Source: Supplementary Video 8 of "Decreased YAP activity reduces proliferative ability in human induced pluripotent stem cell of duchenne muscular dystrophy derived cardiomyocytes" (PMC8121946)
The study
The authors make cardiomyocytes from induced pluripotent stem cells (iPSCs) of a patient with Duchenne muscular dystrophy (DMD; deletion of exons 48–54, no dystrophin). They compare them with healthy-control and CRISPR/Cas9-edited cells, studying the protein YAP, proliferation and the actin cytoskeleton.

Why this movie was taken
It belongs to a pair (Videos 7 and 8) of DMD cardiomyocytes before and after 1 µmol/L lysophosphatidic acid (LPA), a phospholipid acting through G protein-coupled receptors. From the order in the text, this should be the post-LPA movie; the file itself has no treatment label. Red is LifeAct-TagRFP, which labels actin filaments. Cardiomyocytes were identified by EGFP from a troponin T construct, not visible in the frames shown. Single panel, confocal time-lapse of living cells on a glass-bottom dish; stated interval 1 min, z-slices 1 µm thick. The printed clock runs from 0 to 30 min. Scale bar 10 µm.

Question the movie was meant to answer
How do actin filaments behave, particularly at the cell edge, in a DMD cardiomyocyte treated with LPA?

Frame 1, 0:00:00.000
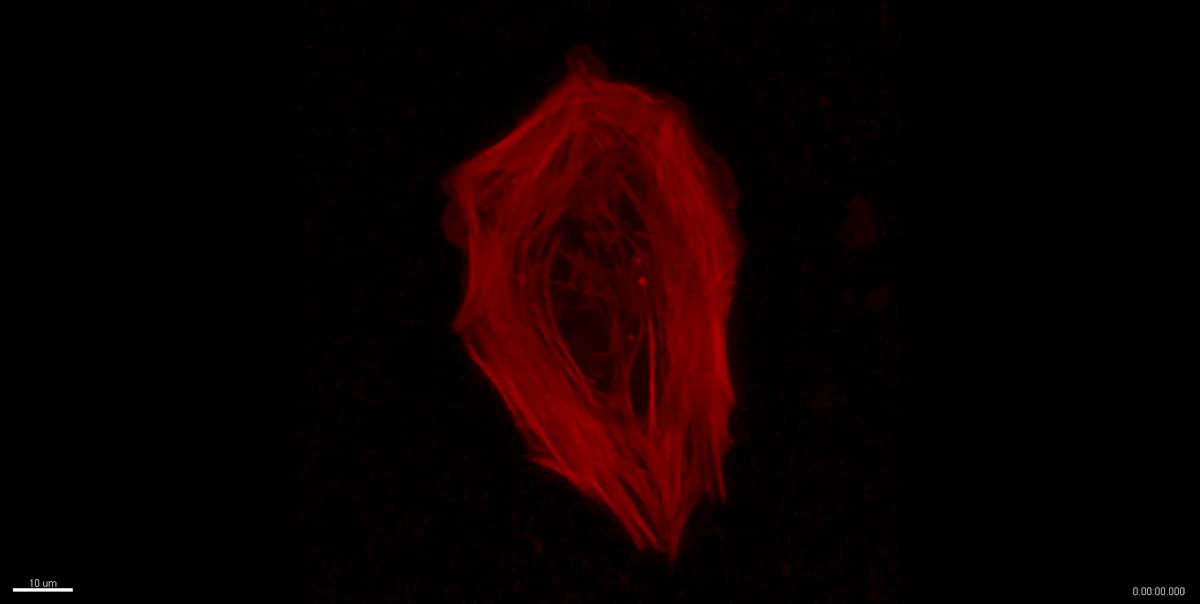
This cardiomyocyte lacks dystrophin, which normally ties cortical actin to the membrane glycoprotein complex and, through it, to the matrix. Its actin is therefore probably anchored through other links: integrin adhesions, and perhaps utrophin, which with α7β1 integrin compensates for lost dystrophin in skeletal muscle (PMC3599653). In ovarian cancer cells, LPA drives YAP into the nucleus through G13, RhoA and ROCK (PMC3655373); in many cells the same route activates myosin II and formins and builds contractile stress fibres. The experiment asks whether LPA can drive this actin programme, especially at the edge, without dystrophin.

At the start of the recording, the cell already holds a dense, tensioned actin array. LifeAct shows thick parallel bundles running along both flanks and converging on the tapered end, where they finish as separate spikes, probably at adhesions. The margin curves inward between pointed corners, as expected when contractile bundles pull between anchor points. The centre has only a loose mesh, a few thin cables and small actin puncta; the nucleus probably lies there, but it is unlabelled. Regular sarcomere striations are not evident, so the bundles look more like stress fibres than mature myofibrils. Faint rounded protrusions at the blunt end and shoulders could be blebs or small ruffles; their motion should distinguish these. With no pre-treatment frame here, this state cannot yet be credited to LPA.

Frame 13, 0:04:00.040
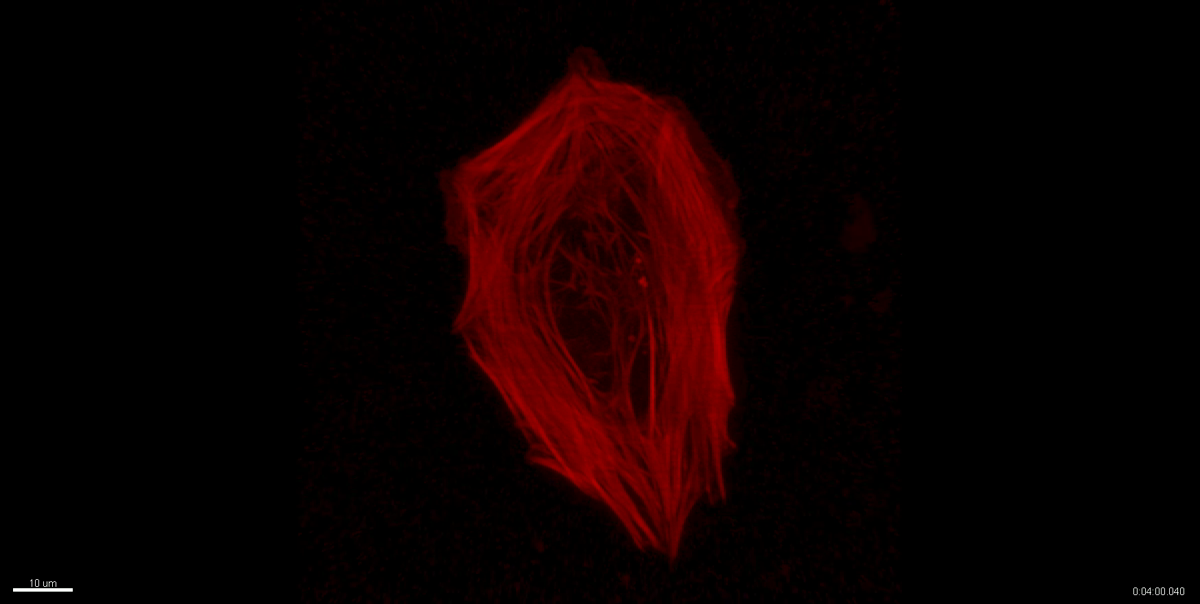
The cell holds its contractile frame almost still while actin remodels in small patches at its margin. The flank bundles keep their course, and their ends at the tapered pole and side corners stay in place, so tension is probably balanced by firm anchorage: myosin may be pulling, but the cell does not shorten. Without dystrophin, integrin adhesions are the likely anchors, though they are unlabelled.

The clearest change is at one shoulder of the blunt half, where two rounded lobes gradually become a more continuous, thin fringe outside the bundles. The protrusions at the blunt tip and opposite shoulder persist for the full four minutes. In blebbing cells one cycle of swelling and retraction takes about a minute (PMC4632591), though some blebs are stabilised, so small lamellipodia or ruffles, probably built by Arp2/3-branched actin, now seem likelier. The fine central mesh looks crisper, but most of that gain comes from image sharpening within a single clock minute, so it is not evidence of filament turnover. No new thick bundle appears, so this interval shows no further stress-fibre assembly attributable to LPA.

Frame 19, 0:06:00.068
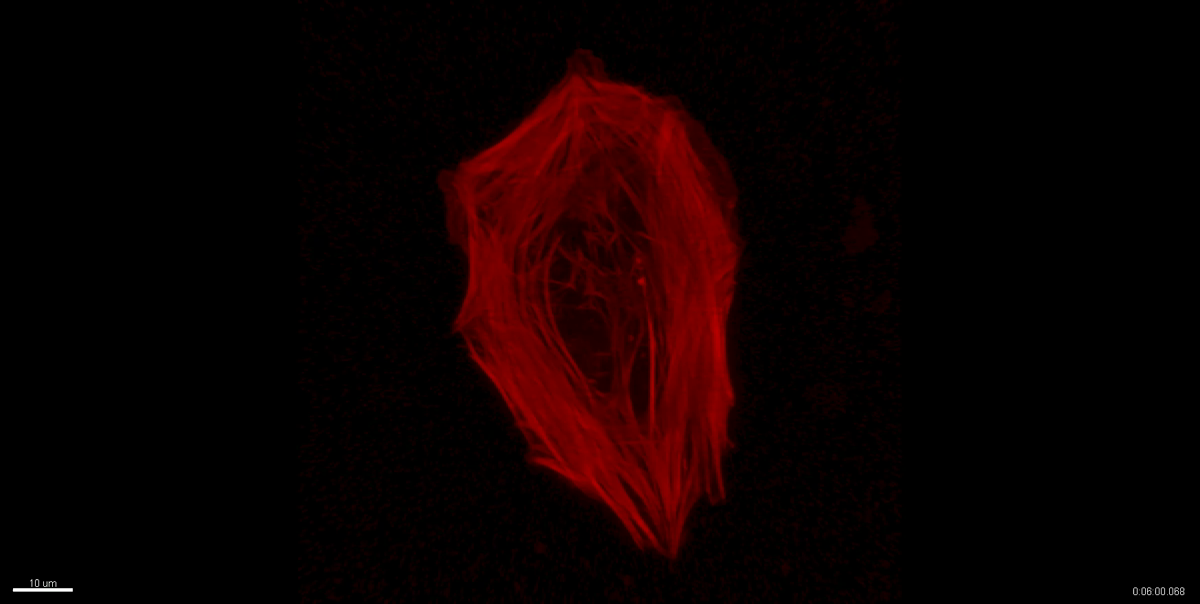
The cell keeps its stress-fibre frame fixed for these two minutes, and nothing in its centre clearly turns over. In the last minute the fine central filaments look softer and sparser, but parts of the flank bundles soften in the same step. A loss of image sharpness or a small focus shift explains both better than sudden filament loss. The larger of the two bright puncta stays put and does not dim, while the smaller one loses about a fifth of its signal, which the same softening could produce. The thick straight cable beside them keeps its line and its brightness.

At the margin, the bundle ends and concave arcs hold their positions, so there is still no sign of net contraction or lost anchorage. The thin fringe at the shoulder and the protrusion at the blunt tip persist with only slight reshaping, which further weakens the bleb reading. A stronger LPA-driven stress-fibre response is not visible here.

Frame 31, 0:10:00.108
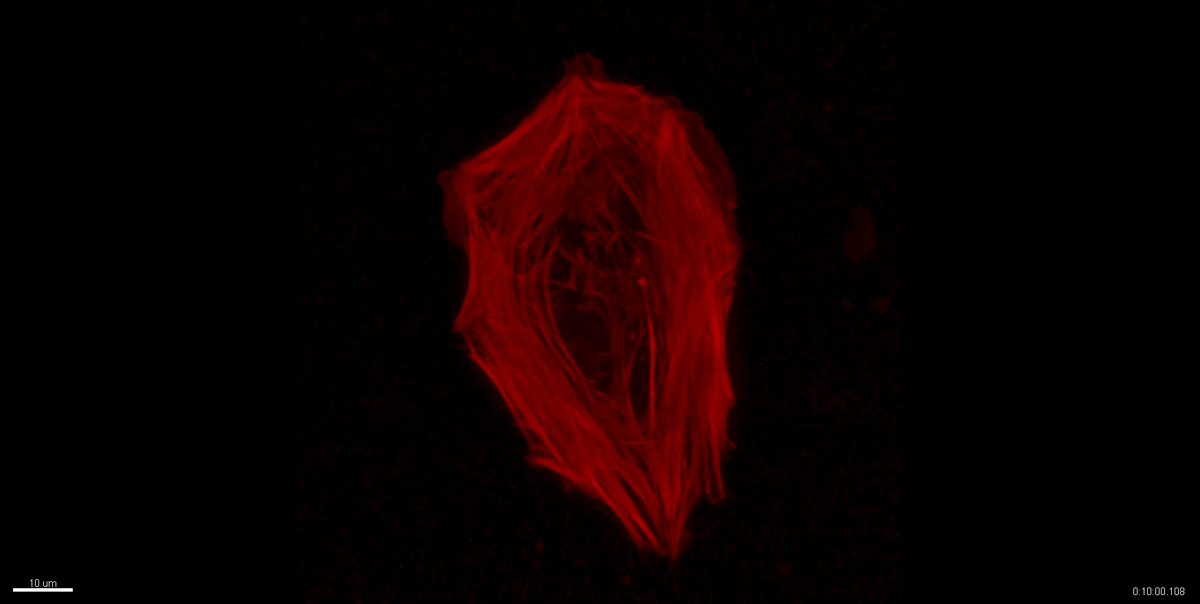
The cell keeps its contractile frame near a steady state while its thin edge starts to trade area between sites. Over these four minutes the flank bundles, concave arcs and anchored ends keep their places, so contractile pull and adhesion probably remain balanced. The frames show no net shortening, spreading or new thick bundle. If LPA has raised RhoA activity, any large rearrangement came earlier or is too slow to see here.

The central mesh also keeps nearly the same strands and crossings, with only slight shifts. The two puncta beside the straight cable persist, which argues against endocytic actin patches, as these usually last a minute or less; stable filament nodes are one possibility.

Remodelling is confined to the thin protrusions. At the blunt tip the rounded sheet draws back by about 0.5–1 µm and its outline becomes ragged, with short ribs, so retrograde flow or myosin pull probably outpaces assembly there. The fringe beside the straighter flank instead broadens near the blunt end by a similar amount and becomes more scalloped, as expected if branched actin is adding to it. The fringe above the concave arc hardly moves.

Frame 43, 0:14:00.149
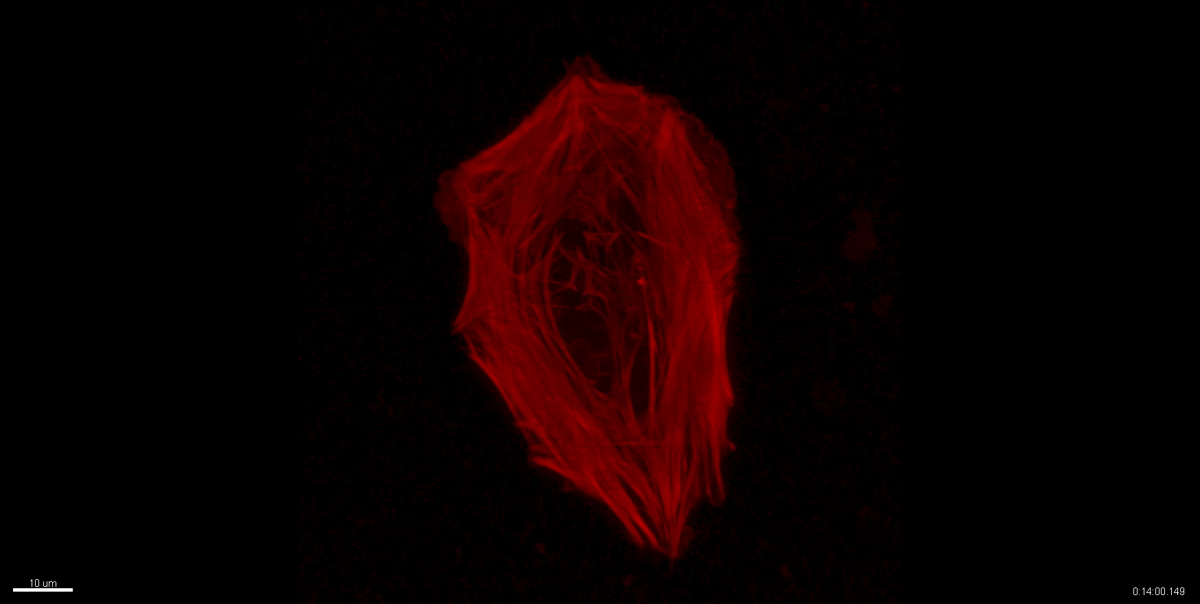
The cell keeps its contractile frame in balance while the thin actin at one corner pushes out. At the shoulder above the concave arc, the fringe fills out from a notched flap into a rounder lobe, whose upper part moves outward by about 1.5 µm over these four minutes. Such slow growth without quick retraction fits a small, probably Arp2/3-driven lamellipodium better than a bleb. The pointed corner and bundles behind it stay put, so the protrusion is not yet matched by any visible new anchorage or stress fibre. The opposite fringe broadens only slightly, and the blunt tip hardly moves.

In the centre, the straight cable loses about a tenth of its LifeAct contrast while the flank bundles lose only a few percent, and the smaller punctum beside it fades to roughly half. The cable may be thinning, or it may be slipping out of focus. The brighter punctum still sits at the cable's end, which supports a stable filament node. Crisper junctions in the mesh come partly from sharpening within single time points, so they are weak evidence for myosin pulling. Any LPA effect visible here is limited to local edge remodelling, and this movie alone cannot assign it to LPA.

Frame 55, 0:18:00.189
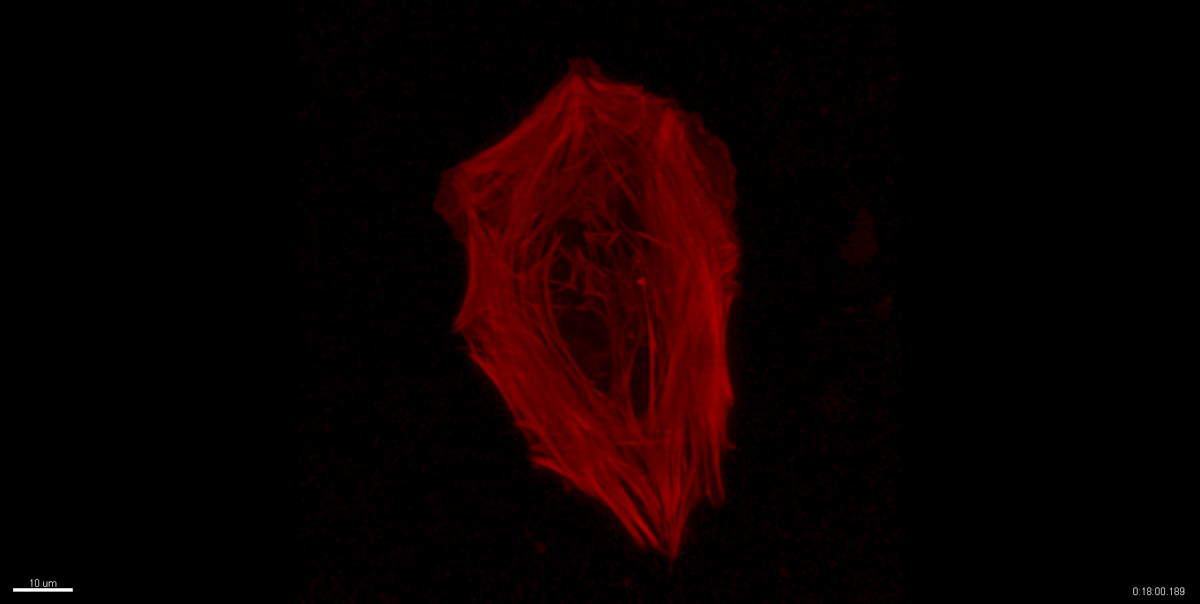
The two shoulders of the cell now remodel differently, while the contractile frame stays balanced. Above the concave arc, the lobe's tip holds its ground, but the side nearer the arc thins and draws in, so the rounded lobe becomes more pointed. On the opposite shoulder, the fringe becomes more notched near its blunt-end side, yet its middle stretch still extends by about half a micrometre. At the blunt tip, the ragged sheet draws back by a similar amount. This local, uncoordinated behaviour suggests that actin assembly and retraction are set patch by patch, probably by local Rac and Arp2/3 activity against myosin pull, rather than by a cell-wide signal.

The lobe has now lasted several minutes without retracting, which further supports a lamellipodium-like sheet, yet no new bundle is seen growing into it. The bundle ends and arcs stay put, and the central mesh and the node at the straight cable barely change. The cell therefore shows neither net spreading nor contraction, and no further stress-fibre assembly attributable to LPA.

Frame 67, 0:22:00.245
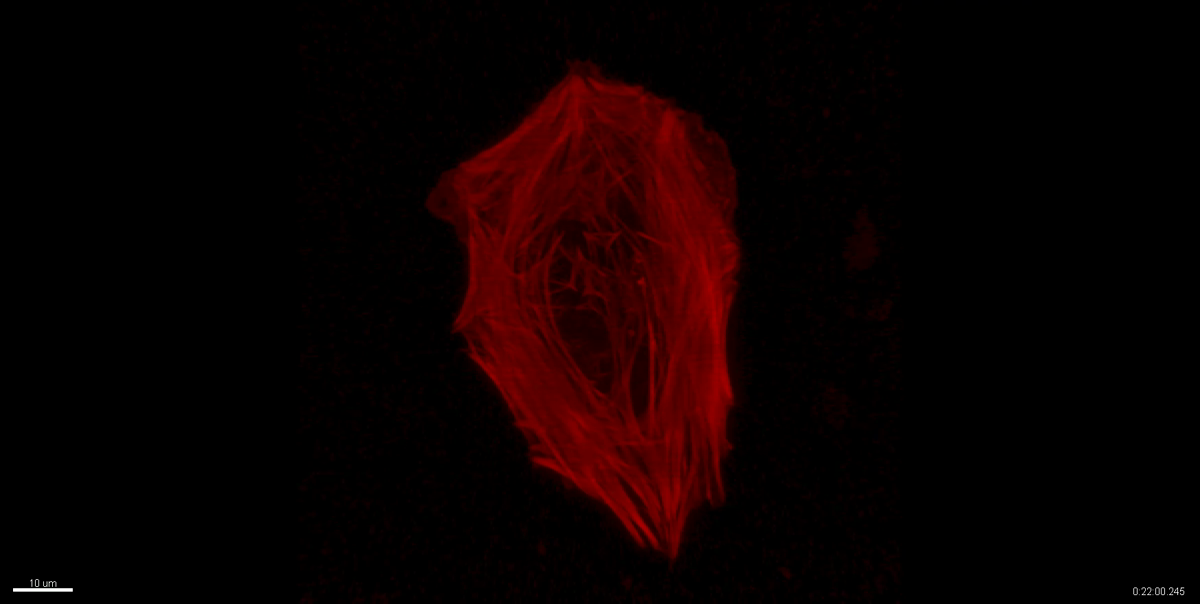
The cell resumes slow protrusion at the shoulder above the concave arc, while the rest of its actin frame stays in balance. The lobe's outer tip advances by about 1.4 µm over these four minutes, fastest in the first three, while its side nearest the arc draws in further by just under a micrometre. The lobe becomes a sharper, outward-pointing sheet with a dim centre and a brighter rim, as expected if filaments are densest where they assemble at the edge. Actin assembly, probably Arp2/3-driven, may be winning at the tip while myosin tension along the arc, or loss of adhesion, pulls back the flank. At roughly 0.35 µm per minute, this is slow for a lamellipodium and much slower than typical bleb expansion. Its pause was therefore temporary.

LifeAct still shows no bundle entering the lobe, and the pointed corner behind it holds, so the advance has not visibly become new load-bearing anchorage. The opposite fringe reshapes its notches and fills out slightly near the blunt end. A filament crossing near the blunt end becomes slightly clearer, from slow rearrangement or a small focus change. The cell neither contracts nor adds stress fibres.

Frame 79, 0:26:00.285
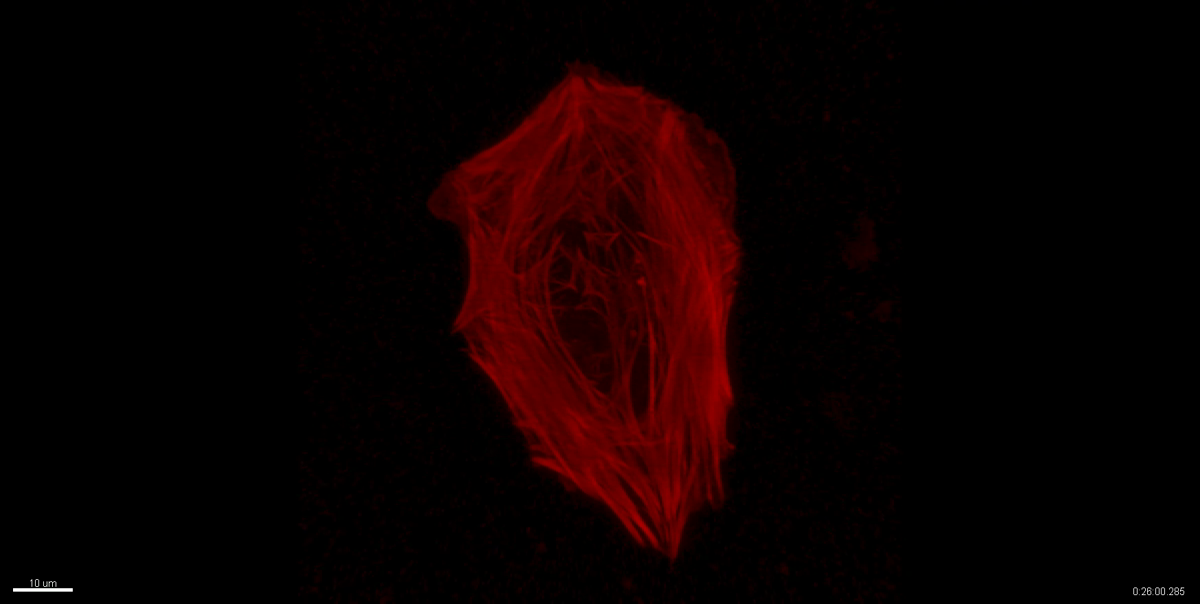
The cell's slow protrusion above the concave arc stalls again. The lobe's tip gains no clear ground over these four minutes, and its outline goes from pointed to blunter and rounder, so actin assembly at the tip now probably only matches retrograde flow and membrane tension. With the earlier pause, this suggests a sheet that advances in short bouts. The latest advance was not the start of sustained spreading. LifeAct still shows no bundle entering the lobe, so it may lack adhesions mature enough to hold each gain, although adhesions are unlabelled.

The opposite fringe stays extended with only minor changes to its notches. The flank bundles, concave arc and spikes at the tapered end stay in place, which again fits balanced pull and anchorage. The central mesh keeps its main crossings, and the node at the end of the straight cable persists, looking slightly brighter, within what a small focus change could produce. No further LPA-type stress-fibre response is visible.

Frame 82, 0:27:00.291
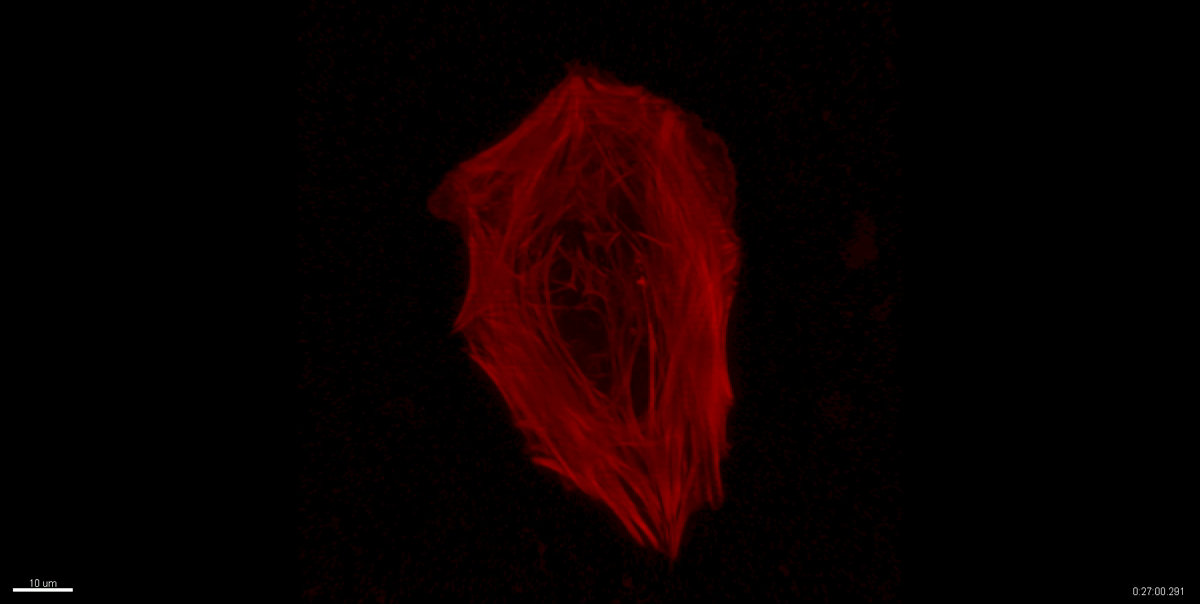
The cell did not visibly change its overall state in this minute. Its flank bundles, concave arc and the spikes at the tapered end keep their places, so contractile pull and anchorage still appear balanced. The lobe above the arc keeps its blunt outline and does not move out or back, so the pause continues. Because a bleb would probably have retracted by now, this again fits a sheet in which actin assembly only matches retrograde flow.

The only differences are slight. A thin strand running from the side corner across the central mesh becomes a little clearer, and a tiny spur low on the straighter flank becomes fainter. With one image a minute, filament turnover could produce such changes, but some neighbouring bundles soften at the same time, so a focus shift or lost image sharpness could too. Neither is good evidence for filament assembly or loss of an adhesion. The node at the straight cable persists, and LifeAct shows no new stress fibre.

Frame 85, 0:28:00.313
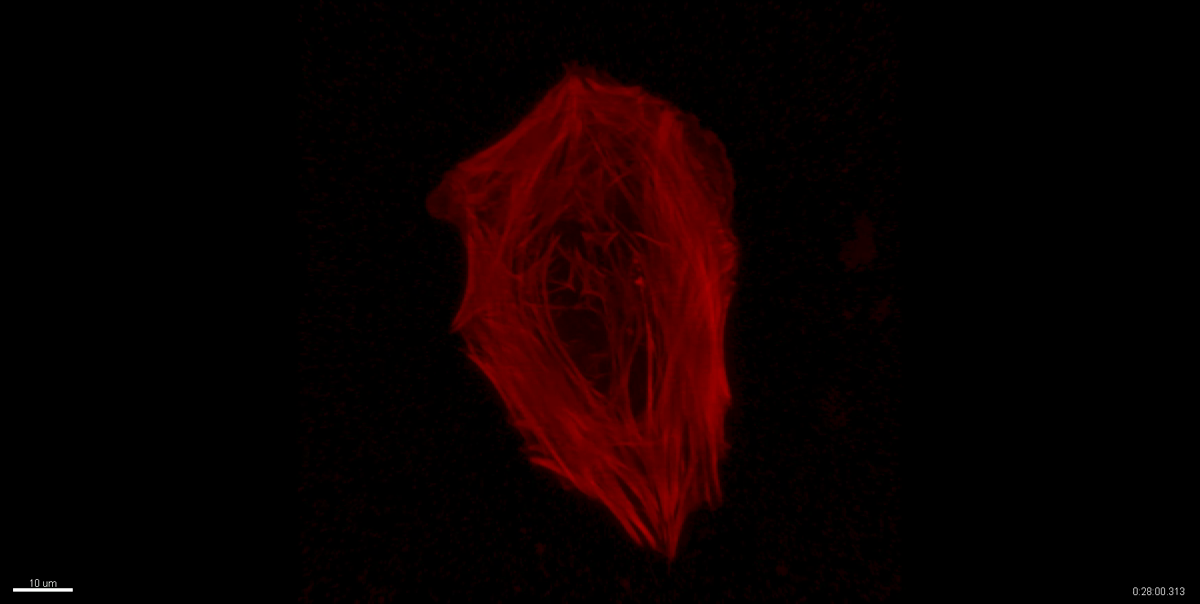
The cell did not visibly change its state in this minute. Everything in it, including the side corner, the node at the straight cable and the lobe's tip, shifts sideways together by a few tenths of a micrometre. That is drift rather than migration or protrusion: the lobe gains no ground relative to the corner and arc beside it, so its pause continues, with actin assembly probably still only matching retrograde flow.

Behind the lobe, LifeAct shows a few short strands slightly more clearly, but none reaches into the sheet, so there is still no sign of the lobe becoming load-bearing. The thin strand from the side corner across the mesh remains visible, so it is probably a persistent filament, although this does not show that it newly assembled. The flank bundles keep their spacing and the opposite fringe its notches, which again fits a frame whose pull and anchorage are balanced, with no new LPA-type stress fibre.

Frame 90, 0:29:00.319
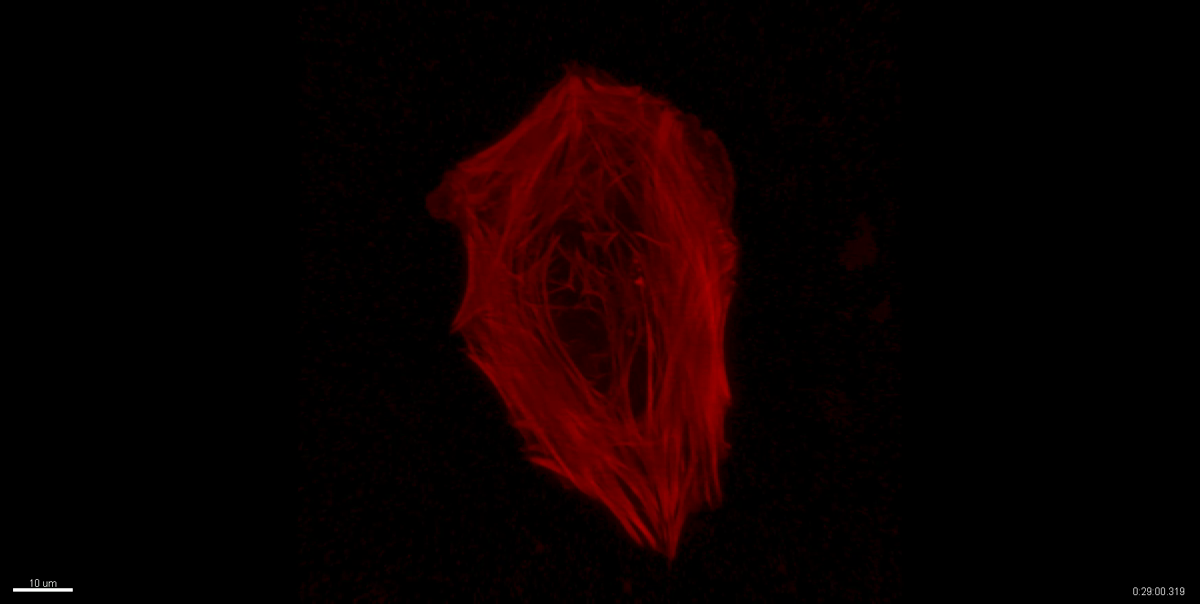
The cell stays in the same balanced state. The flank bundles and the spikes at the tapered end keep their positions, and so do the concave arc and the side corner, so myosin pull and anchorage still appear matched. The lobe above the arc neither advances nor retracts. Slight texture changes appear at its base, but they arise while the clock stands at 29 min, so they come from the video and not from actin. No bundle reaches into the lobe, and assembly at its tip probably still only offsets retrograde flow. The opposite fringe keeps its extent and its notches near the blunt end, with no change beyond the image-to-image variation. The ragged sheet at the blunt tip also holds its short length.

The strand from the side corner remains visible across the mesh, and the node at the straight cable persists. LifeAct still shows no new stress fibre, so the late recording adds no sign of a continuing LPA response.

